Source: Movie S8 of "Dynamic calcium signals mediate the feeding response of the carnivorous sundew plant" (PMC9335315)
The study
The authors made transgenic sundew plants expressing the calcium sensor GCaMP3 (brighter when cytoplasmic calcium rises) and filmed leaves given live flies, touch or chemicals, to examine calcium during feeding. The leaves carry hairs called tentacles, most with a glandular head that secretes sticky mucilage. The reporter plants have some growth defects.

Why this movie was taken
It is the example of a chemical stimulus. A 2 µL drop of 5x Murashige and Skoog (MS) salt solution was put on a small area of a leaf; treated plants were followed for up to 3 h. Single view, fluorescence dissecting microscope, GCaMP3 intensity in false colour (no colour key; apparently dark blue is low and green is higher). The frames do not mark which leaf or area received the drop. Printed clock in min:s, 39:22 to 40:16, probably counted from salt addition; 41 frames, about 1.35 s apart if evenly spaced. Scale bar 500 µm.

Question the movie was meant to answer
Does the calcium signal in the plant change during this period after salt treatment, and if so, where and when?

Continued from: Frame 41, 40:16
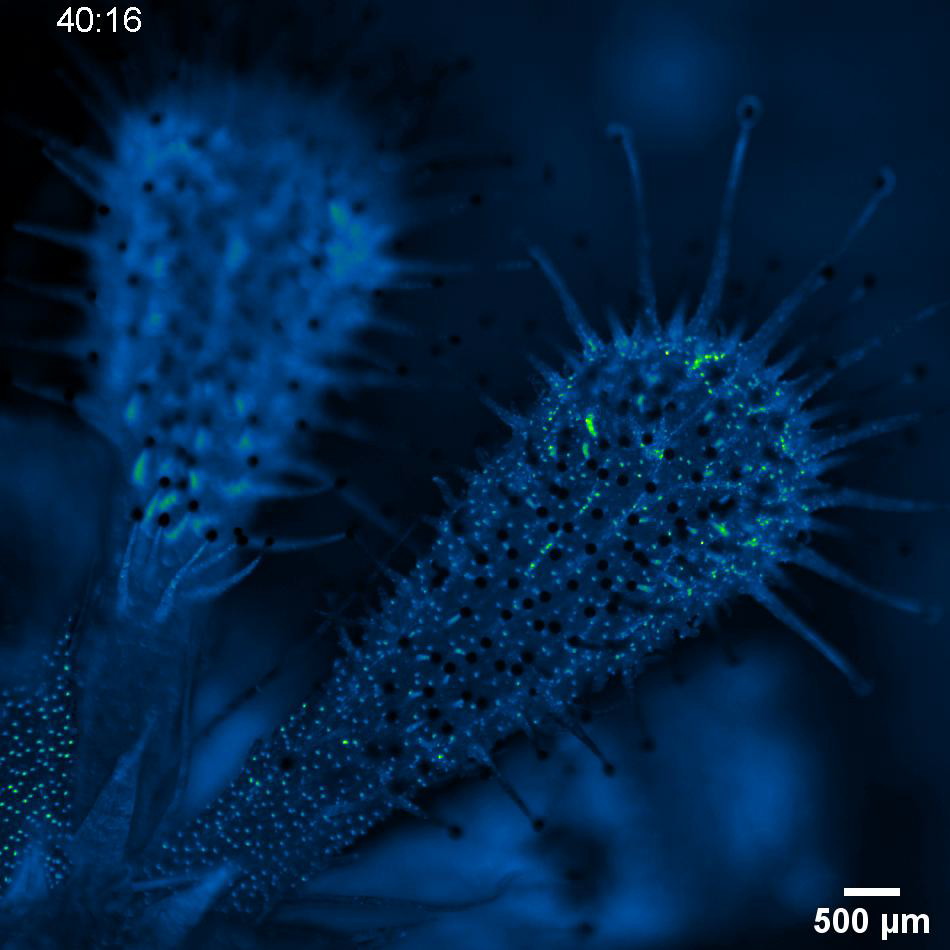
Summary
The sundew's leaves are separate traps joined through a shared stem, and calcium can link them. From 39:22 to 39:53 calcium crept up near one side of the sharper leaf's tip, in a zone about a millimetre across, while the rest stayed low. At 39:54 the rise there became abrupt; by 39:55 most of that blade was high, and by 39:57–39:58 so were its petiole, the probable stipules and other leaves' petioles. The signal then climbed the further leaf from base toward tip (39:58–40:10), slowing from roughly 1.5 to 0.2 mm per second; only its outermost tip stayed nearly dark. By 40:16 the first leaf and rosette centre were near rest, presumably through pumps and exchangers, but the further leaf kept from a quarter of its rise at the base to over half near the tip. Spread at about 2 mm per second in the first leaf is too fast for simple diffusion, and faster than the 0.06–1 mm per second of vascular calcium waves in Arabidopsis, which are attributed to bulk flow of amino acids [PMC9586480]. A self-renewing electrical wave opening calcium channels is likely, but voltage was not measured, and a pressure wave or moving messenger remains possible. No tentacle visibly bent.

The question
Yes: calcium changes markedly during this period, in one transient. It builds locally near the sharper leaf's tip (39:22–39:53), bursts out at 39:54, covers that blade by 39:55, reaches the petiole and rosette centre by 39:57–39:58, enters other leaves from 39:58, and clears in the first leaf, but only partly in later ones, by 40:16. The 39:35, 39:54, 39:55, 39:58, 40:06 and 40:16 frames show this best. The movie answers whether, where and when clearly. It answers only partly whether salt was the cause: the drop's site is unmarked, the event comes about 39 minutes after probable application, and no untreated plant is shown. Spontaneous activity or osmotic stress could also explain it. In the study's hard-touch movie (Movie S7) a wave also runs from one leaf's tip to the rosette centre and then up the other leaves, so the route is not specific to salt.

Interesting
The local rise lasts at least 30 seconds before the wave bursts from the same place. This looks like a slow build-up to a firing threshold, perhaps as salt penetrates. The cluster then peaks first, stays dimmer than the surrounding margin and mostly falls below its pre-wave level. Its cells may be partly refractory or salt-stressed, or residual liquid may blur them. I am sure of the sequence but not the cause; marking the drop with an inert dye, an osmotic control and surface electrodes would help.

The probable stipules, which trap nothing, give some of the strongest signals and then fall quickly. They may lie close to the vascular route, or simply express more reporter. A ratiometric calcium sensor and vascular cuts would separate these.

Calcium rises in tentacle stalks across several leaves without visible bending, and in long marginal tentacles it climbs from base to head. In sundews, action potentials normally start below the tentacle head and run to its base, and several are needed for bending [PMC10181276]. One wave arriving from the blade may therefore be insufficient, perhaps priming rather than triggering. My confidence is moderate: in other sundew species bending can begin as late as 51 seconds after a stimulus [PMC9740574], and this movie ends about 20 seconds after the wave starts. Longer filming with repeated stimuli and channel blockers would test this.

